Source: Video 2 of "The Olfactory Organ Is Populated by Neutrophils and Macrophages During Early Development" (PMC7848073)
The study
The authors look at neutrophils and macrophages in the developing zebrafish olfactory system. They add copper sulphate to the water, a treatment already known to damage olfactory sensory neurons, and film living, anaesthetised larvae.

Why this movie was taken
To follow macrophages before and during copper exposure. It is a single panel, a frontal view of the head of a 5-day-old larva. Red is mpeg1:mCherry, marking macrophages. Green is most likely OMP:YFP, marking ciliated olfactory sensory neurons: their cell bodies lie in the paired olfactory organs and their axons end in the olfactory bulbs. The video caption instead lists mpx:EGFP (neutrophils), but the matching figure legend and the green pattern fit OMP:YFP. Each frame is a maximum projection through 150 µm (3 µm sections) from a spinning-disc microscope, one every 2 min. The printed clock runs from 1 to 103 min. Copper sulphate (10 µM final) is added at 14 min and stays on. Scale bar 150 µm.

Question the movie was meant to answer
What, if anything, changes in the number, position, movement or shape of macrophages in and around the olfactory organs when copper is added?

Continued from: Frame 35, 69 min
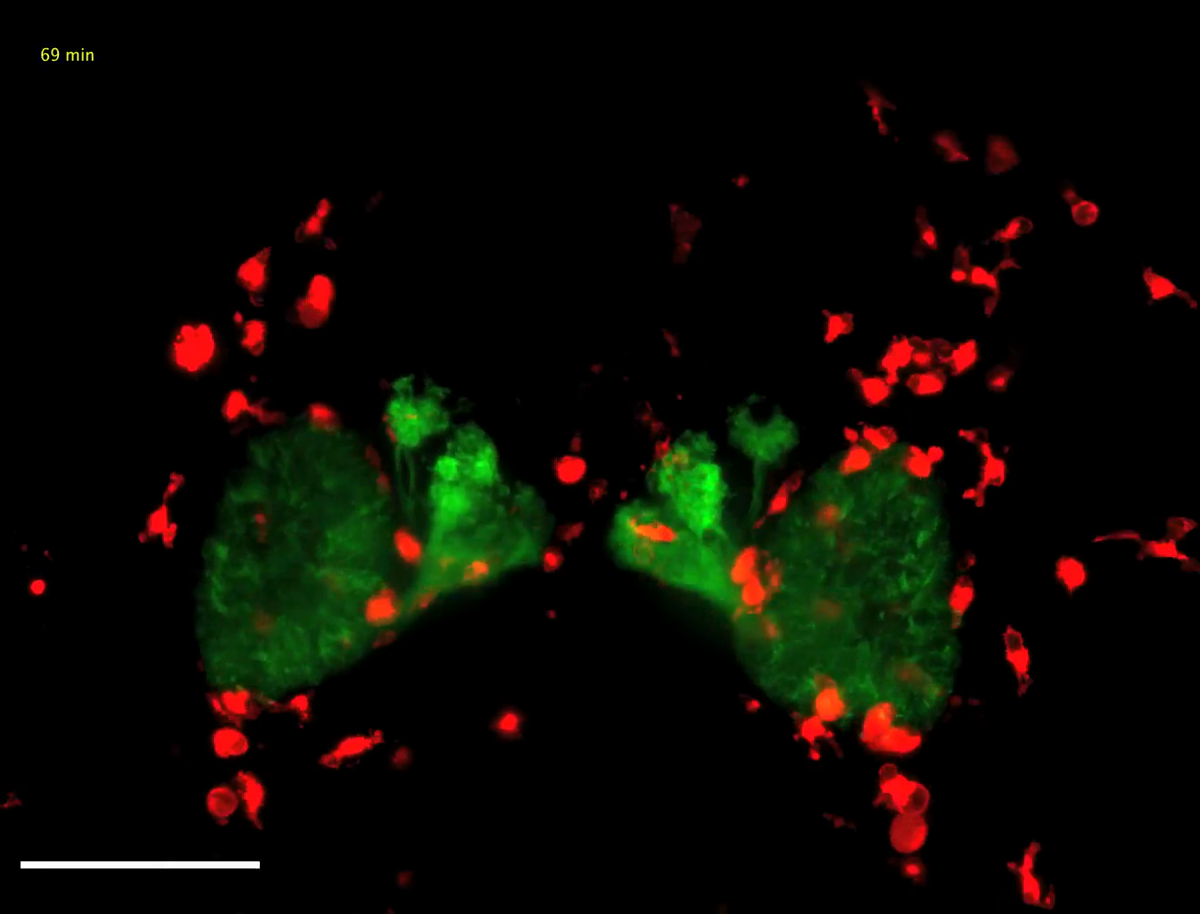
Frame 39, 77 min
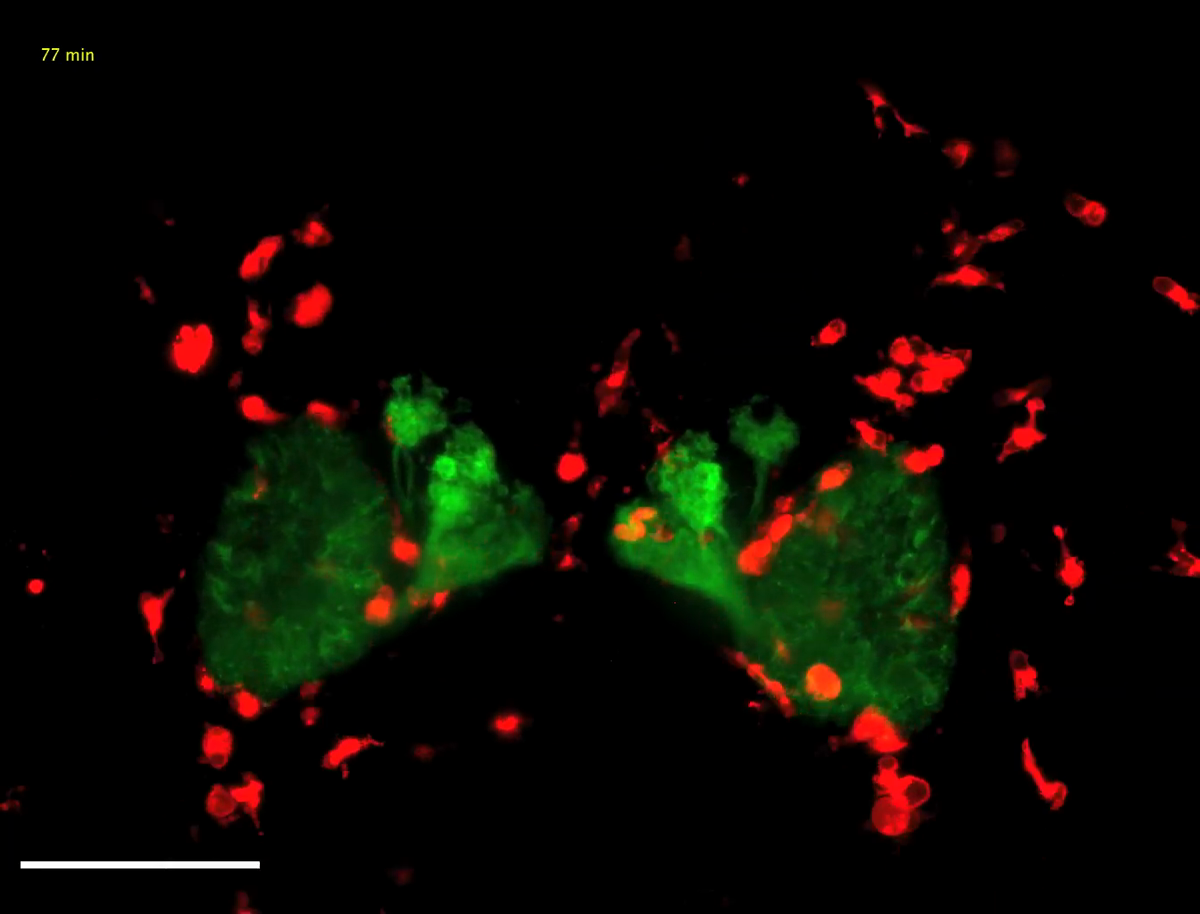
Sixty-three minutes into copper, macrophages keep redistributing along tissue edges, and long-range travel now includes the midline. There, a faint macrophage above the bulbs stretches into a thin strand by 75 min, then contracts beside one bulb, apparently covering about 90 µm at 11–12 µm/min, among the fastest moves so far. Across the midline, the nerve macrophage that was heading toward the bulb has turned back toward the organ, so traffic there is reversible.

The trio at the other nerve exit strings out up the medial edge and meets a cell descending from the top. At that organ's lower pole, two neighbours part: one flattens along the medial margin, the other rounds up over or within the epithelium, perhaps to handle debris, though no neuronal cargo is visible. Just below both lower poles, rounded macrophages show bright rims around dim interiors, as if they held large vacuoles.

Lateral to each organ, a cell runs roughly 55–60 µm alongside it without joining, while a branched cell withdraws. Probably local guidance and patrol still compete. The epithelial OMP:YFP has nearly levelled off at a little over half its pre-copper level, while the axon terminals in the bulbs persist.

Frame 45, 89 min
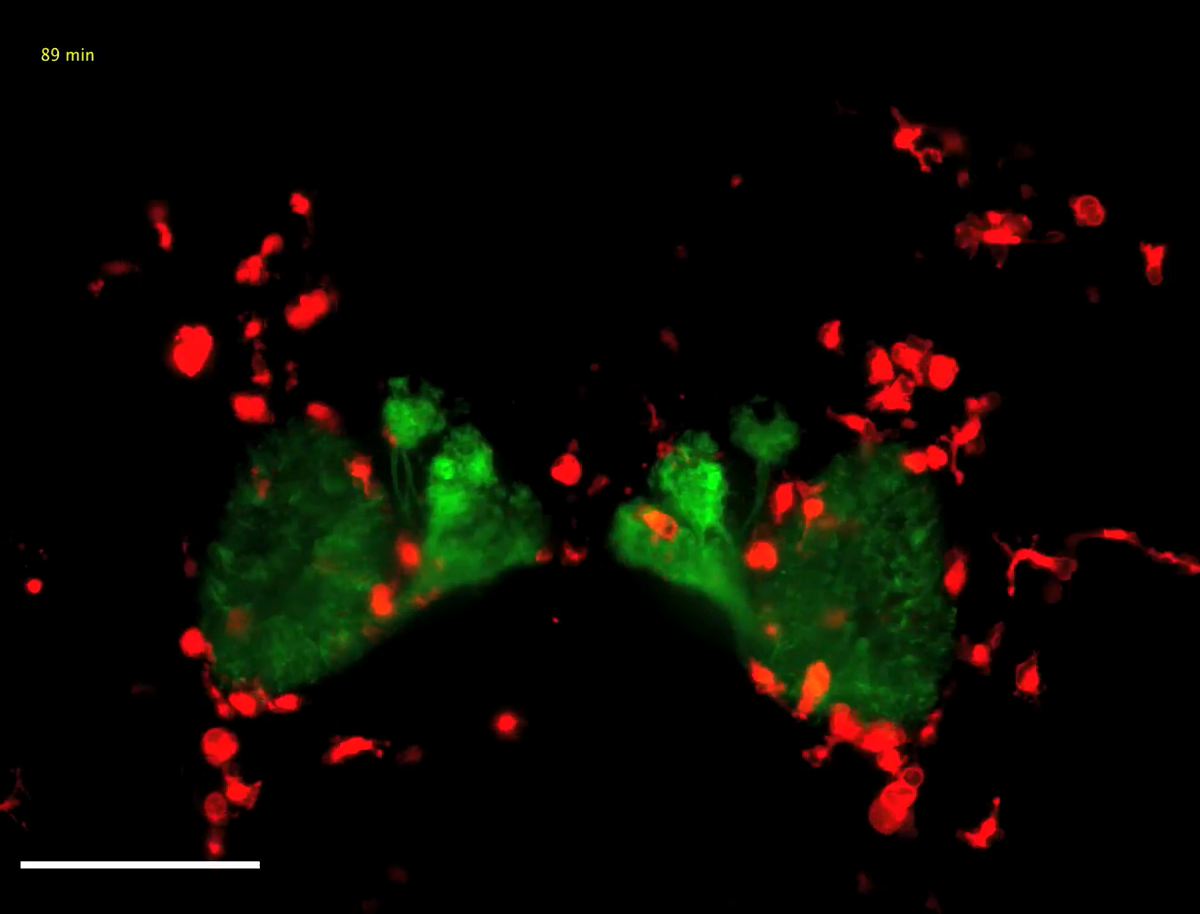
Seventy-five minutes into copper, macrophages from the lateral tissue resume closing in on both organs. Beside one organ, a macrophage that previously ran alongside without joining crawls about 30 µm and docks on the lower lateral edge by 85–87 min. Outside the other organ, a cell loops past the rounded cluster, then reaches down to the upper lateral margin; another may follow at up to about 20 µm/min, though its identity is uncertain between frames. Farther out, a macrophage extends over at least 75 µm and, in projection, meets a cell sending branches toward the organ, probably actin-driven search along a shared tissue track.

At that organ's medial edge, the strung-out cells regroup, one staying rounded at the nerve exit while two send processes over the epithelium. Both lower poles become crowded again: macrophage coverage about doubles on one side, to over three times its pre-copper level, and rises by about half on the other.

A sustained or renewed damage cue remains plausible, but some lateral cells still wander without joining. The epithelial OMP:YFP stays at a little over half its pre-copper level, so this second gathering comes after most of the neuronal signal loss; debris is a possible attractant, though none is seen being taken up.

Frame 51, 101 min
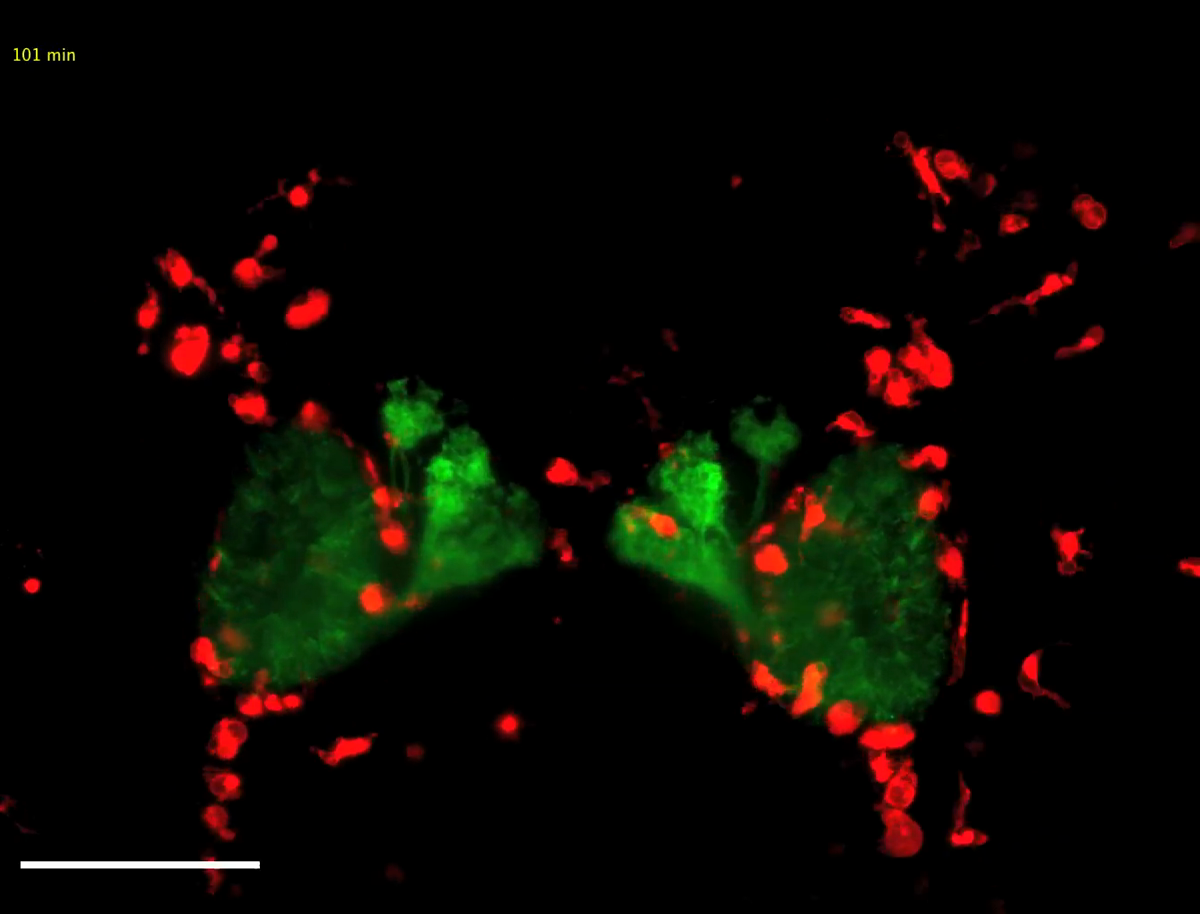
Eighty-seven minutes into copper, macrophages keep lining the organ margins, but occupancy still turns over. The cell that reached the upper lateral margin of one organ slides on, rounds up by 95 min and stays, while its partner appears to leave outward, though its fast, faint passage makes identity uncertain. Farther out, the two joined macrophages separate; one sends an arm to the margin, then contracts into a branched cell outside it. Flat processes now run along that lateral edge, as if cells were crawling along it.

On the opposite organ, a macrophage moves about 20 µm down the medial edge toward the nerve exit and a thin cell stretches behind it, making a file. The first organ's crowded lower pole loosens into a chain of rounded cells.

Sustained local attraction combined with patrol probably explains this turnover better than one-way recruitment. A distant cell also extends toward the rounded cluster without arriving. The epithelial OMP:YFP holds at about half its pre-copper level, dim and patchy, while axon terminals persist in the bulbs; the neurons have lost signal without the organ losing its outline.

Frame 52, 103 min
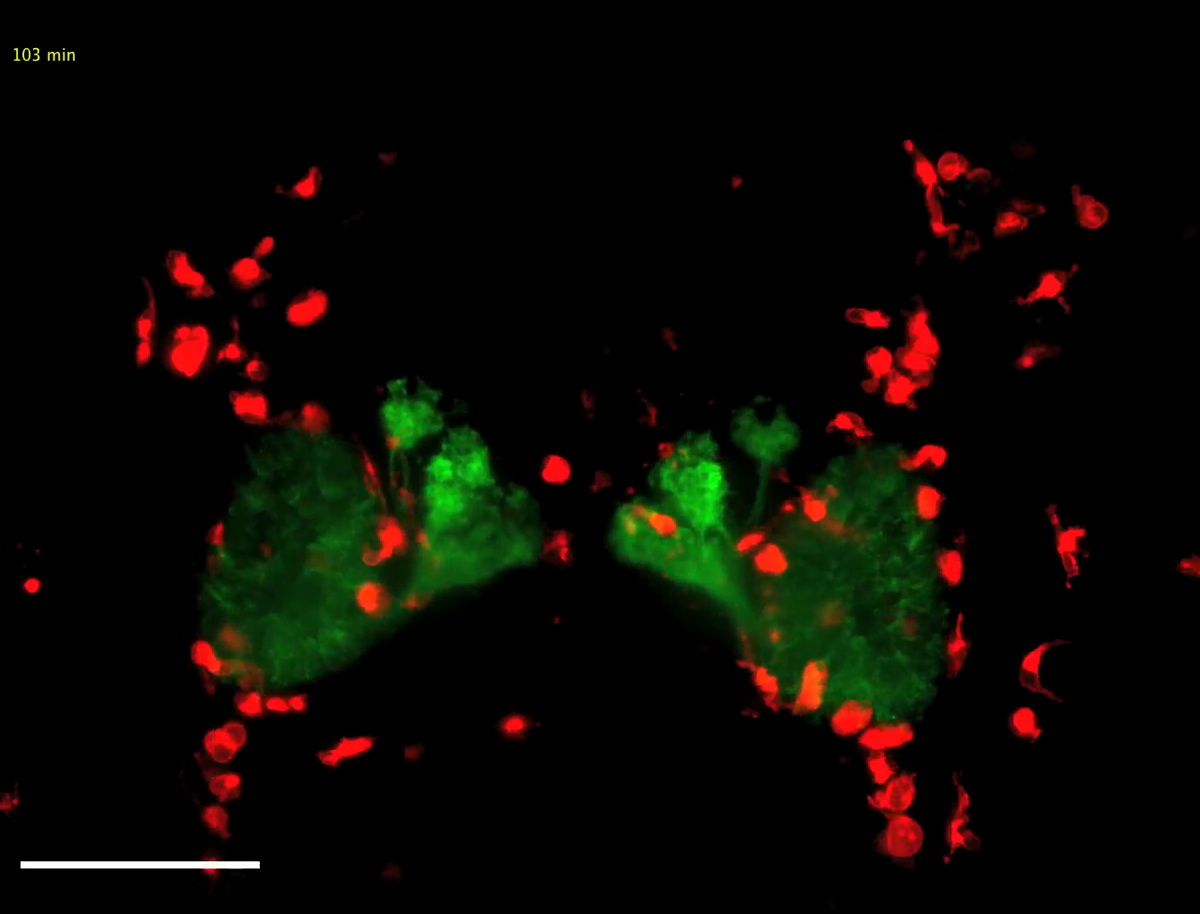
Eighty-nine minutes into copper, the macrophages are still rearranging along the organ edges, with no final settled state. On one organ, the file on the medial edge closes up: its upper cell apparently drops about 20 µm to press against its neighbour near the nerve exit. Opposite, the branched medial-edge cell pulls in its arms and rounds up, and the flat lateral-margin cell shortens and thickens, as expected if a crawling cell contracts its rear.

Traffic away continues too: a rounded macrophage outside that organ's lower edge moves about 25 µm outward (roughly 13 µm/min), while the branched cell beyond it only lengthens its processes. The packed margin cells mostly hold position.

Over the whole movie, macrophages redistributed toward the lower poles and nerve exits after copper and those at the organs swelled, without a clear rise in number; local damage signals on top of patrol are the probable cause. Over the same period the epithelial OMP:YFP fell by about half in both organs while axon terminals kept roughly three quarters or more of theirs, which points to injury of the exposed neurons. With a short baseline and no untreated control here, copper remains the likely rather than proven cause, and no engulfment is visible.

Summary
Ciliated olfactory neurons touch the outside water and send axons directly into the brain, so this route needs local phagocyte surveillance. Before copper (1–13 min), mpeg1:mCherry macrophages already occupied the organ margins and nerves. Some crawled at about 5 µm/min without shared direction, while others held their posts.

After copper at 14 min, nearby macrophages shifted by 19–23 min and had packed at the lower poles and nerve exits by 31 min. Some lateral cells then approached at roughly 7 µm/min (37–51 min), while cells at the organs rounded and swelled. From 53 min, arrivals and departures mixed, and one lower pole emptied to its pre-copper level. Gathering resumed at one nerve exit at 61–69 min and at both lower poles by 85–89 min. At 103 min, cells still lined the margins but remained mobile.

The neurons changed in parallel. Epithelial OMP:YFP began falling at about 1% per minute once copper was added, lost over a fifth by 31 min and about half by 103 min in both organs, and its radial pattern became patchy. The bulb terminals faded mainly before copper and then changed little, so general bleaching is not enough to explain it. A second OMP:YFP larva of the study dims similarly in copper, but an OMP:RFP larva hardly does in its first hour; injury that quenches or acidifies YFP is therefore as possible as cell loss. Short-range damage signals probably bias an existing patrol.

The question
Partly answered. Position changes most clearly: macrophage coverage of one lower pole nearly triples by 31 min, returns to baseline by 57 min and exceeds three times baseline by 89–101 min; the other pole rises by about half, with a dip near 77 min. Shape also changes: cells at the organs thicken from about 10 to 13–14 µm by 45–57 min and remain somewhat larger, while distant cells do not. The same swelling is reported for local macrophages in another movie of the study. Movement speeds up near and far, from an average of about 1–2 to 2–3 µm/min over 15–45 min, but its average bias toward the organs is weak, so directed approaches belong to individual cells. Number does not rise: about 24 cells at the organs before copper, about 17 in mid-movie, when packed or out-of-focus cells may be missed, and about 23 at the end. Redeployment without a local increase also occurs around lateral-line hair cells killed by neomycin (PMC7820375). A 13-min baseline, one larva and no untreated control leave copper the likely, unproven cause.

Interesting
1. Ring-like macrophages, bright-rimmed with dim interiors, appear from about 31–35 min and especially at 77–103 min, including away from the organs; one below a lower pole swells to over 20 µm. They could contain large vacuoles or phagosomes, or reflect copper stress. The appearance is fairly certain, the cause is not. Test with membrane and lysosome markers, with and without copper.

2. A macrophage comes to overlap one olfactory bulb at 51–57 min, and one or more lobed cells lie there at 77 and 103 min. They might be inspecting stressed axon terminals. Overlap is certain; identity over time and location inside the bulb are not. Test with depth-resolved imaging, a microglial marker and labelled axon debris.

3. Macrophages repeatedly crawl along the medial organ edges and form files below both lower poles by 103 min. In another larva of the study with labelled vessels, a vessel runs along the medial edge to the nerve exit, so it may be that track; I could not identify one for the files below the poles. Test by labelling vessels and nerves and photoconverting cells in the files.

